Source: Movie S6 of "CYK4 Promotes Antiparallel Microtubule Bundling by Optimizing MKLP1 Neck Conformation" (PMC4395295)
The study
Centralspindlin is a complex of two ZEN-4/MKLP1 kinesin subunits and two CYK-4 subunits that works in cytokinesis. The authors use high-speed atomic force microscopy (AFM), FRET and in vitro assays to examine how CYK-4 is assembled with ZEN-4 and what it contributes.

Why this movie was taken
It is one of a set comparing constructs to assign the parts seen by AFM. It shows purified C. elegans protein made in bacteria, not cells: Z601 (ZEN-4 residues 1-601, without the C-terminal tail or fluorescent tag) with C40G (CYK-4 residues 1-40 fused to a short, about 20-residue, GCN4 coiled coil in place of CYK-4's own longer one). One molecule lies on mica in buffer. Left: height above the mica, brighter orange is higher. Right: same image with the authors' pseudocolour; in their key yellow is ZEN-4 motor domain, cyan neck region, magenta ZEN-4 coiled coil and tail, red CYK-4 coiled coil (not all need appear). Field 60 x 60 nm, 100 ms per frame, clock 0.10 to 30.00 s. Scale bar 20 nm.

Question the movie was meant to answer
What shape and domain arrangement does the complex have when the CYK-4 coiled coil is replaced by a shorter one?

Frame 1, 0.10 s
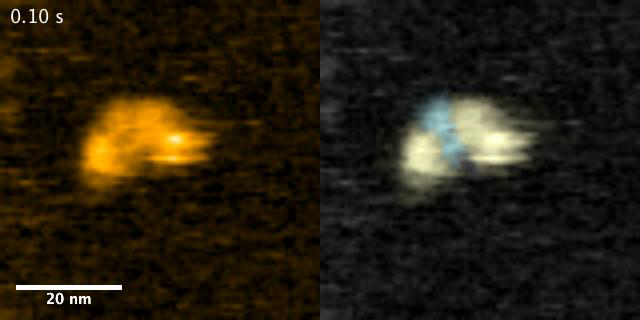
Centralspindlin bundles antiparallel microtubules at the central spindle and helps recruit the regulators of cytokinesis. Its ZEN-4 dimer supplies two kinesin motor domains, joined through an unusually long neck to a coiled coil. In the full complex, the N-terminal parts of two CYK-4 subunits bind that neck region, and CYK-4's own coiled coil pairs them. Here the assembly is cut to its core: ZEN-4 lacks its C-terminal tail, and CYK-4 keeps only the ZEN-4-binding segment plus a GCN4 coiled coil that should be only about 3 nm long. If a rod seen in other constructs belongs to CYK-4's coiled coil, it should shrink or vanish here. With no microtubule present, any movement will reflect flexibility and contact with mica or tip, not stepping.

The complex now lies as a compact arch about 25 nm across, with two globular masses that the authors assign to the motor domains on either side of the neck. The motors therefore appear splayed apart while still joined. One stands higher and has an edge broken along the scan lines, so it is probably loosely held and shifting during the scan. No distinct coiled-coil rod projects, which fits the shortened design, but one frame cannot exclude a short stalk lying against or beneath the neck.

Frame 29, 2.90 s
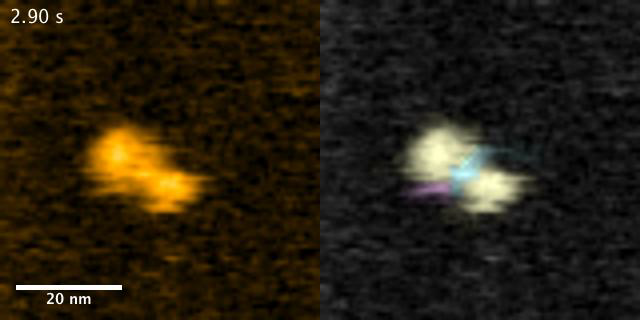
The two motor domains are moving relative to each other while the complex stays together, so the neck behaves as a flexible hinge. One motor probably rests on the mica, because until 2.80 s it mostly stays within about 3 nm of its starting place. Its partner swings around it: the arch straightens into an elongated body by 0.50-0.70 s and is bent again by 0.90 s. By 2.90 s the motors lie as two lobes on a new axis, still bridged by the neck. Thermal motion and nudges from the tip could drive this.

A short projection beside the neck, which the authors assign to the ZEN-4 coiled coil, flickers in and out from early on: faintly at 0.30 s, strongly at 0.90 s, then in several frames at 1.40-1.70 s and 2.00-2.10 s, and at 2.80-2.90 s. It lies on either side of the neck, so it is probably loosely held and often hidden or too mobile to record. The 0.90 s lobe lies close to where the swinging motor was at 0.50-0.80 s, so it could be that motor caught mid-scan. At 1.90 and 2.40 s the complex is three-pronged or forked with nothing assigned, so domain identity is uncertain there. Nothing is assigned to a CYK-4 coiled coil, as expected if the GCN4 substitute is too short to resolve.

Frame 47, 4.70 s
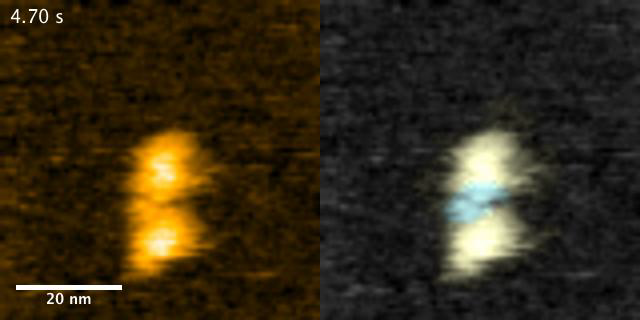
The two motor domains keep rearranging around the neck without separating, so the truncated core, including CYK-4's short ZEN-4-binding segment if it is still bound, holds together through large changes of shape. Until about 4.30 s the upper motor mostly stays within about 3 nm of one place, apart from the frames in which the molecule is distorted, so mica probably still holds it while its partner moves. The complex stretches into a zigzag by 3.50 s, is compact at 3.70-3.80 s, and is a zigzag again at 3.90 s. The zigzags probably mean it moved while being scanned, so their length is unreliable. By 4.00-4.10 s the motors form a V with the neck at its vertex.

The upper motor then shifts by roughly 6-8 nm by 4.40 s, so its grip on mica probably slipped. By 4.70 s the motors lie nearly in line, about 14 nm between peaks, with the neck between them.

At 4.10 s a faint ZEN-4 coiled-coil stub is assigned outside the vertex, but none is marked at 4.70 s; it probably lies beneath the neck or moves too fast to resolve. Still no CYK-4 rod is assigned.

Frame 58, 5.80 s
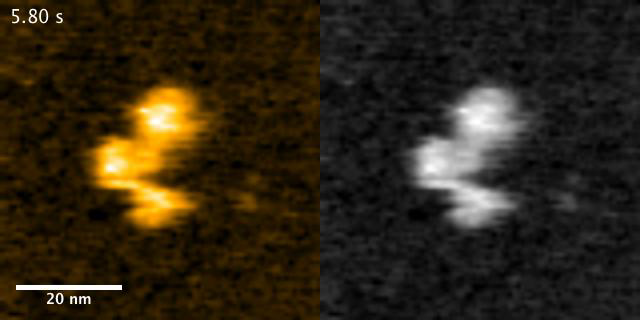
The complex holds an extended form for about a second: two motor domains nearly in line, with the neck between them. The neck still gives: the distance between motor peaks drops to about 11 nm at 5.10 s, then reaches about 17 nm by 5.30 s. Between 5.30 and 5.40 s both motors move 7-9 nm the same way, so the whole molecule probably slid over mica, pushed by the tip or briefly released; with no fixed landmark, an image shift is possible.

At 5.60 s a faint ZEN-4 coiled-coil stub is assigned beside the neck, so this segment is intermittently detectable. By 5.80 s there are three lobes and no assignment. One motor has barely moved. The lowest lobe sits near its partner's previous position and meets the middle lobe at a sharp step along the scan lines, so that partner may have jumped mid-scan and been recorded twice. An exposed coiled coil is the alternative. Three lobes do not show three domains, and no CYK-4 rod is assigned.

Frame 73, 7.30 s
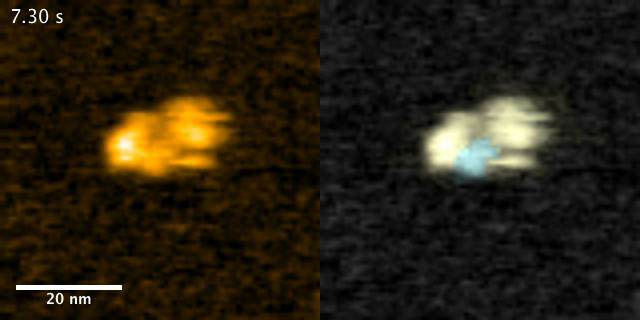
The neck is folding and reopening again, bringing the two motor domains together and apart while the core stays joined. Until about 7.00 s one motor keeps its place within about 2 nm, even through the folded frames, so it was probably held by mica while its partner moves. The motors sit about 17-18 nm apart at 6.10 s, with the neck as a lower bridge, then about 12 nm apart or less at 6.30 and 6.50 s.

From 6.60 to 6.80 s the authors assign no domains: the mobile half is broken into lobes, then by 6.80 s the complex is one compact mass. By 6.90 s it is already open again with the neck visible. The held motor shifts by about 5 nm at the end, and at 7.30 s the motors lie side by side, about 13 nm apart, with the neck offset to one side as in the opening arch. One motor is streaked along the scan lines, so it is probably still mobile.

The third lobe of 5.80 s is gone by 5.90 s, consistent with a motor recorded twice. A trace of ZEN-4 coiled coil is assigned beside the neck at 6.40 s. A small, low particle also appears at 5.90 and 6.30-6.50 s, separated from the complex by about 10 nm and changing position, so it is probably not part of it. No CYK-4 rod is assigned.

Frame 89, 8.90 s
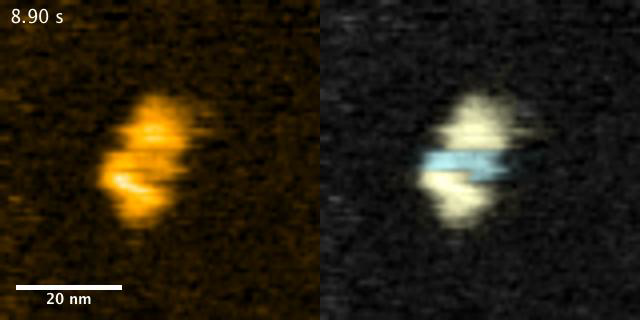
The two motor domains fold onto the neck and stay packed, with brief loosening, for about a second, then reopen, so the flexible core also has a longer-lived closed state. From 7.50 to 8.70 s most frames show one mass about 15-20 nm across, often with peaks higher than in the open arch at 7.30 s. The motors probably crowd against or partly over each other or the neck. The authors assign no domains, except at 8.00 s, when they colour the whole mass as motor. The closure is not rigid: at 7.70 s the mass spreads into several lobes, and at 8.60 s a streaked extension suggests that one part swings out during the scan before packing again at 8.70 s.

A faint, low spot near the complex at 7.40-7.80 s wanders by several nanometres between frames and lies 5-14 nm beyond its edge. It resembles the loose particle seen about a second earlier, so it is probably a small fragment moving on mica rather than the tip of a coiled coil still attached to the complex; whether it is protein shed from a centralspindlin cannot be told. At 7.40 s a faint patch just beside the complex is assigned to the ZEN-4 coiled coil.

By 8.90 s the motors lie at opposite ends, roughly 10-12 nm apart, with the neck between. Sharp steps along the scan lines make the neck's outline unreliable. No CYK-4 rod is assigned.

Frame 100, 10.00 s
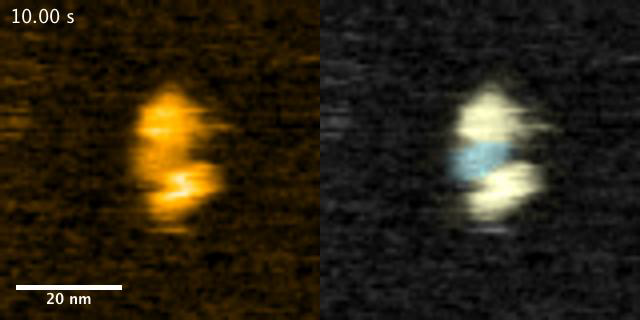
The core goes through another fold-and-reopen cycle, this time with a shorter closed phase, so the time it stays closed varies. At 9.10 s one motor domain is jagged along the scan lines, probably because it is shifting during the scan. By 9.30 s both motors and the neck are packed into one unassigned mass about 17 nm across, and by 9.70 s they have reopened, with the neck assigned between them.

At 9.50 s about half the mass seems to vanish along a scan line, yet it is back at 9.60 s. The molecule probably jumped, or the tip briefly lost tracking; no domain dissociated.

After reopening, the upper motor stays within about 2 nm while its partner moves to and fro. The partner lies below at 9.80 s, about 13 nm away. At 9.90 s it is folded up to about 8 nm from the held motor, with a detached strip left near its earlier position, and the authors colour both as motor. By 10.00 s it is extended again, about 12 nm away and swung to the other side. One domain recorded in two places within a single scan fits a swing faster than the frame time, so the neck allows both bending and rapid pivoting. Thin streaks beside the upper motor recur, but may be tip trailing or a mobile segment; no coiled coil, ZEN-4 or CYK-4, is assigned.

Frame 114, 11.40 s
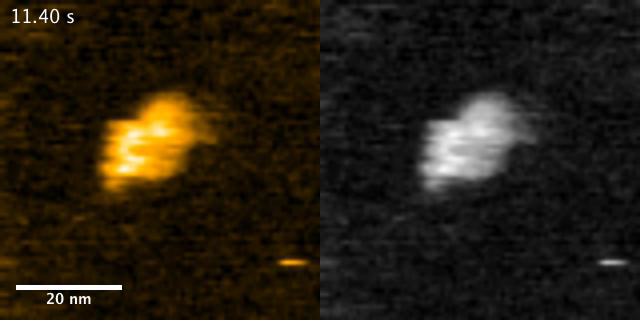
The neck keeps swinging one motor domain around its partner, and the swing is now clearly fast relative to the scan. At 10.20 s a sharp projection juts from the waist of the molecule, and the lower motor occupies nearly that position at 10.70 s, after a roughly 13 nm move from 10.50 s. The projection is therefore probably that motor caught mid-scan, though a briefly exposed coiled coil is possible. The motors are about 14 nm apart at 10.50 s and 9 nm at 10.70 s, then about 12 nm by 11.20 s, with the neck between. From 10.70 to 11.20 s the upper motor hardly moves, so mica probably holds it for now.

By 11.40 s the core has become a broader, serrated, unassigned mass, probably because the motor or neck shifted between scan lines; it is less compact than earlier closed states. A faint shoulder recurs beside the upper motor and spans several scan lines, which favours a mobile segment slightly over tip trailing. The authors colour it with the motor and assign no coiled coil.

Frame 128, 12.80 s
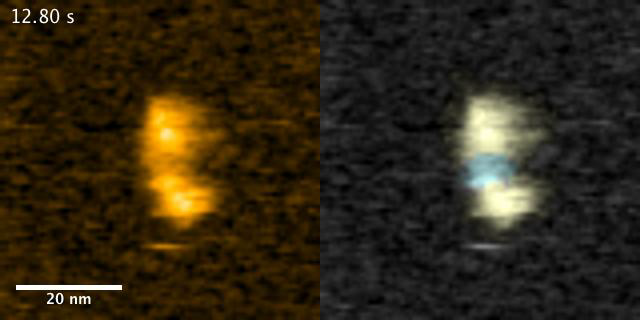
The neck now works as a hinge between two recurring arrangements, bent and nearly straight, while one motor domain serves as the pivot. The upper motor keeps its place within about 3 nm, extending the hold seen from 10.70 s, so mica probably still grips it. Its partner sits to one side at 11.60 and 11.90 s (motors about 9-10 nm apart), lies in line at 12.10 s (14 nm), and folds back by 12.30 s (9-10 nm). It is still folded at 12.70 s, then swings roughly 13 nm within one frame to lie nearly in line again at 12.80 s. Such reversals suggest little energy separates the two shapes, though the tip may drive some of them.

At 12.60 s the complex is two touching lobes without assignment; the broader one probably contains both the swinging motor and the neck. The shoulder beside the upper motor persists at 11.90 s, but the authors colour it with the motor, and neither a ZEN-4 coiled coil nor a CYK-4 rod is assigned in this interval. The single-line streak below the molecule at 12.80 s is too brief to call a domain.

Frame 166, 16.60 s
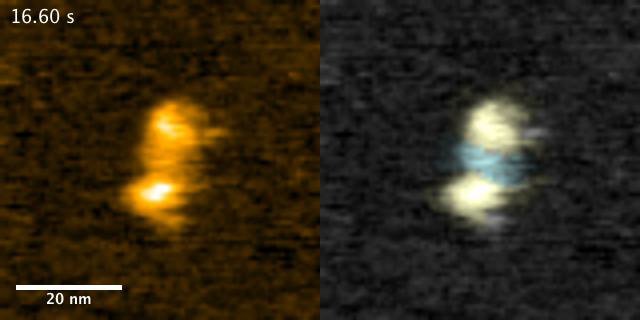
The neck keeps letting one motor domain flip around its partner, between a folded and an in-line position, often within one or two frames. The upper motor stays within about 2 nm throughout, so mica probably holds it even while the core closes.

At 13.40 s a third lobe juts out between the motors, and the authors assign it to the neck, which would mean that the neck bows sideways. It lies where the swinging motor sat at 13.00 s, however, and that motor folds back to this side at 13.80 and 14.20-14.40 s, so the lobe may instead be the motor recorded twice. By 14.70 s the motors are in line with the neck between. At 15.30 s the side lobe returns, unassigned and as tall as the motors. The swinging motor is folded into nearly that place at 15.20 s and again at 15.50-15.70 s, which favours one motor seen in two positions.

At 15.10 s a streaky ZEN-4 coiled-coil stub is assigned beside the neck, for that frame only. The core closes into one mass around the upper motor at 16.00 s, but is extended just before and after, so this closure is a flicker; by 16.60 s the motors are about 12 nm apart. No CYK-4 rod is assigned.

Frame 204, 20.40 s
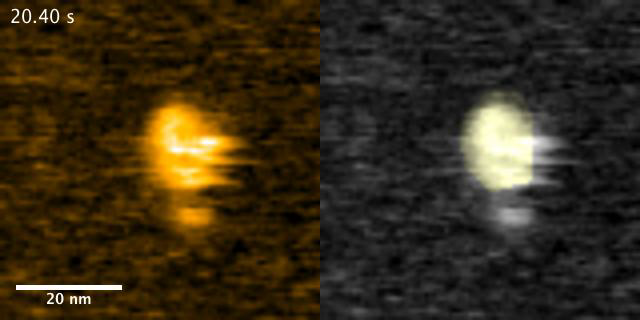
The neck keeps swinging one motor domain around a nearly fixed partner, through roughly a right angle and back several times. The upper motor stays within about 3 nm, so mica probably still holds it. By 17.20 s the lower motor has folded up beside it, the two peaks only about 5-7 nm apart, yet at 17.40 s it lies in line about 13 nm away. At 17.90 s it is folded again and shredded along the scan lines, and a detached strip about 13 nm below is also assigned to it, which supports one motor being recorded in two places as it moves.

The motor is in line at 18.00 s, folded at 18.20 s, extended to the other side at 18.50-18.80 s and folded at 18.90 s. The jagged frames among these have no assignment, while the neck is coloured in most of the others. The complex is straight, with the neck visible, from 19.80 to 20.20 s. A short ZEN-4 coiled-coil stub is assigned beside the neck at 19.60 s only.

At 20.40 s the authors colour one packed mass as motor, jagged on one side. A low, unassigned spot lies below, near where the swinging motor was at 20.30 s, so it may be that motor recorded again, although it is only about half as high; a coiled-coil end remains possible. No CYK-4 rod is assigned.

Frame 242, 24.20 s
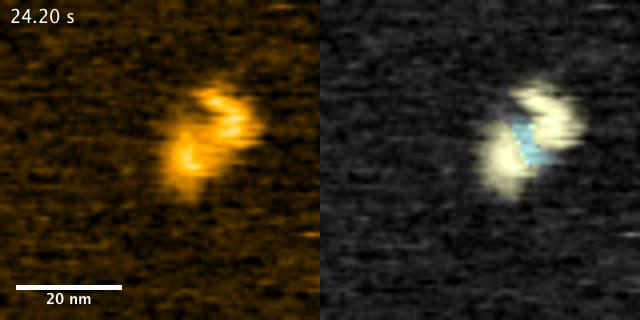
The neck carries one motor domain to and fro around its partner across a span of roughly 110 degrees, so the joint has a wide range. Until 21.40 s the held motor keeps the place it has had for many seconds, and its partner flips from below (20.50 s) to one side (20.60-20.90 s), through a broad, unassigned shape at 21.00 s, and back below by 21.20 s. By 21.60 s both motors have moved about 6-8 nm in broadly the same direction, so the complex probably slid over the mica, pushed by the tip or briefly released; a shift of the image is possible. The same motor then holds its new place within about 3 nm.

From there the partner lies mostly below until 22.50 s, moves to the side at 22.60-22.80 s, returns below at 23.10-23.40 s, is at the side again by 23.60 s, and hooks above the held motor at 24.20 s, usually 9-13 nm away. These reversals, with no microtubule present, point to diffusion or tip nudging rather than directed motion.

The authors assign the neck between the motors in most frames; it is missing mainly where the shape is blurred or compact. The low spot of 20.40 s is gone by 20.50 s, which favours a motor recorded twice. No coiled coil is assigned, ZEN-4 or CYK-4.

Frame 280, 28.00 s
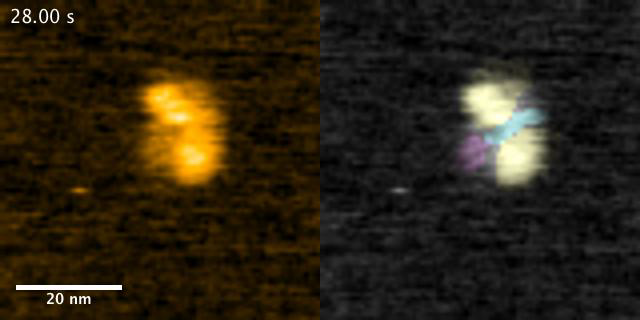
The short ZEN-4 coiled coil becomes detectable for longer than usual, projecting from the neck beside the motors. The authors assign it at 24.80 s, in six consecutive frames from 26.00 to 26.50 s, and at 27.40, 27.80 and 28.00 s. The 24.80 s lobe could still be the swinging motor caught mid-scan. The run at 26.00-26.50 s is more convincing: the motors lie side by side, about 8-11 nm apart, and a small, low patch stays next to the neck. It keeps to one side until 26.40 s and is on the opposite side at 26.50 s; it also changes side between 27.80 and 28.00 s. At 28.00 s it extends only about 6-7 nm and sits lower than both motors. The stub therefore probably flips easily across the neck, though the switch could also be one of assignment. The GCN4-fused CYK-4 segment may be packed within it, but no separate CYK-4 rod is assigned.

The mobile motor keeps reversing around its partner: below at 24.50 s, above at 25.10 s, below at 25.80 s and above again at 26.80 s, which supports diffusion or tip nudging over directed motion. The pivot motor drifts only about 4 nm. After a compact, unassigned moment at 27.00-27.10 s the spacing reaches about 16 nm at 27.40 s, exposing the neck as a middle lobe, before the core bends and shortens by 28.00 s.

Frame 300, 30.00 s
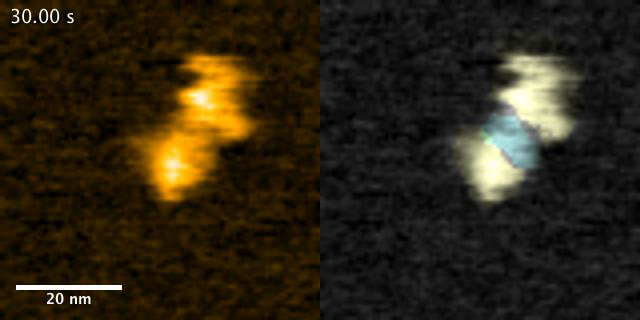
The neck lets one motor domain flip repeatedly around its partner, then pauses folded to one side before reopening. The upper motor crosses from side to side in nearly every frame between 28.40 and 29.10 s, including a move of about 12 nm between the bent, unassigned form at 28.70 s and the opposite side at 29.00 s, with positions between them at 28.80 and 28.90 s. Such to-and-fro motion within 0.1-0.2 s is faster than the scan follows cleanly, and fits diffusion or tip nudging. From 29.20 to 29.70 s the motor rests on one side, about 9-10 nm from its partner at 29.30 s and unassigned for most of that time. The motors are well apart again by 29.80 s and about 13-14 nm apart at 30.00 s, where the upper one is a zigzag and probably moving mid-scan. The lower motor stays within about 2 nm for most of the interval, then shifts about 4 nm at 29.70 s, so its grip on mica probably slipped.

The ZEN-4 coiled-coil patch leaves only unassigned streaks at 28.20-28.30 s and is not assigned afterward.

Throughout, the core remains two motors on a flexible neck, with an occasional short stub and no CYK-4 rod. That fits the rod in fuller constructs being CYK-4's coiled coil, though this movie alone cannot show that the CYK-4 fragment stayed bound.

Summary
Centralspindlin's ZEN-4 neck joins two motor domains and, in the full complex, binds CYK-4. In this truncated core the neck acts as a flexible linker, letting the motors rearrange widely without separating. The complex begins as an arch (0.10 s), straightens and bends within a second, and lies nearly in line at 4.70 s. It repeatedly packs into compact masses (3.70-3.80, 6.80, most of 7.50-8.70, 9.30-9.60, and briefly at 16.00, 20.40 and 27.00 s) and reopens.

For long stretches one motor stays nearly fixed, probably held by mica, while its partner swings around it: until about 2.8 s, at 5.5-7.0 s, and, apart from a brief excursion at 10.50 s, from about 8.9 to 21.4 s. The whole complex jumps 6-9 nm at 5.40 s and again by 21.60 s, then the pivot holds again until it drifts near the end. The partner covers a span of roughly 110 degrees at 21.70-24.20 s, but to and fro, often reversing within 0.1-0.3 s. Open spacing is usually 9-16 nm, about 12 nm typically. With no microtubule present, diffusion or tip nudging explains the motion better than stepping. Some three-lobed or split shapes (5.80, 9.90, 15.30 and 17.90 s) probably record one motor twice.

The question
The movie answers partly. The complex is two globular motor domains joined by a central, bendable neck, seen as an arch at 0.10 s and in extended form at 4.70 and 30.00 s. A short ZEN-4 coiled-coil stub is assigned in only about 26 of 300 frames, mainly at 0.30-2.90 and 26.00-28.00 s, otherwise in single frames (4.10, 5.60, 6.40, 7.40, 15.10, 19.60 and 24.80 s). No CYK-4 rod is assigned in any frame. In the authors' movie of the same ZEN-4 fragment with a longer CYK-4 fragment (Z601/C120), the neck often stands out as an arm beside the motors, capped by an assigned CYK-4 coiled coil in most frames. In their movie of Z601 alone that cap and arm are absent, and the ZEN-4 stub is assigned in about 199 of 300 frames. The missing rod here therefore fits its being CYK-4's own coiled coil, and the neck-between-motors layout looks more like Z601 alone than like Z601/C120. Each comparison rests on one molecule. A 3 nm GCN4 segment may be hidden or unresolved, and the movie cannot show that CYK-4 stayed bound. Domain identities rest on the authors' colouring, and 86 frames have none.

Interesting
1. The neck permits wide swings, yet open motor spacing stays limited. In earlier work, part of the MKLP1 neck folds into a globular domain that keeps the heads about 13 nm apart, and CYK-4 binding prevents both motors from engaging one microtubule (PMC7876049). The spacing here fits such a tether of limited reach; whether this short CYK-4 fragment restricts the motors is a guess. Test by varying tip force, comparing many molecules with and without C40G, and measuring motor-motor FRET in solution.

2. The compact state lasts about a second at 7.50-8.70 s, with raised peaks and brief loosening, but is shorter elsewhere. Weak contacts between motors, or with the neck, could stabilise it; mica trapping is equally possible. Confidence is low. Test by measuring dwell times across many molecules, salts, nucleotides and surfaces, and by crosslinking.

3. The ZEN-4 stub is assigned far less often than in the Z601-alone movie, and it can change sides of the neck between consecutive frames (26.40 to 26.50 s). It may tuck under the neck, move too fast to resolve, or be hidden by the CYK-4 fragment. I am fairly sure it is intermittent, not why. Test with a globular tag on ZEN-4's C-terminal end, a separate tag on GCN4, and a stabilised coiled coil.

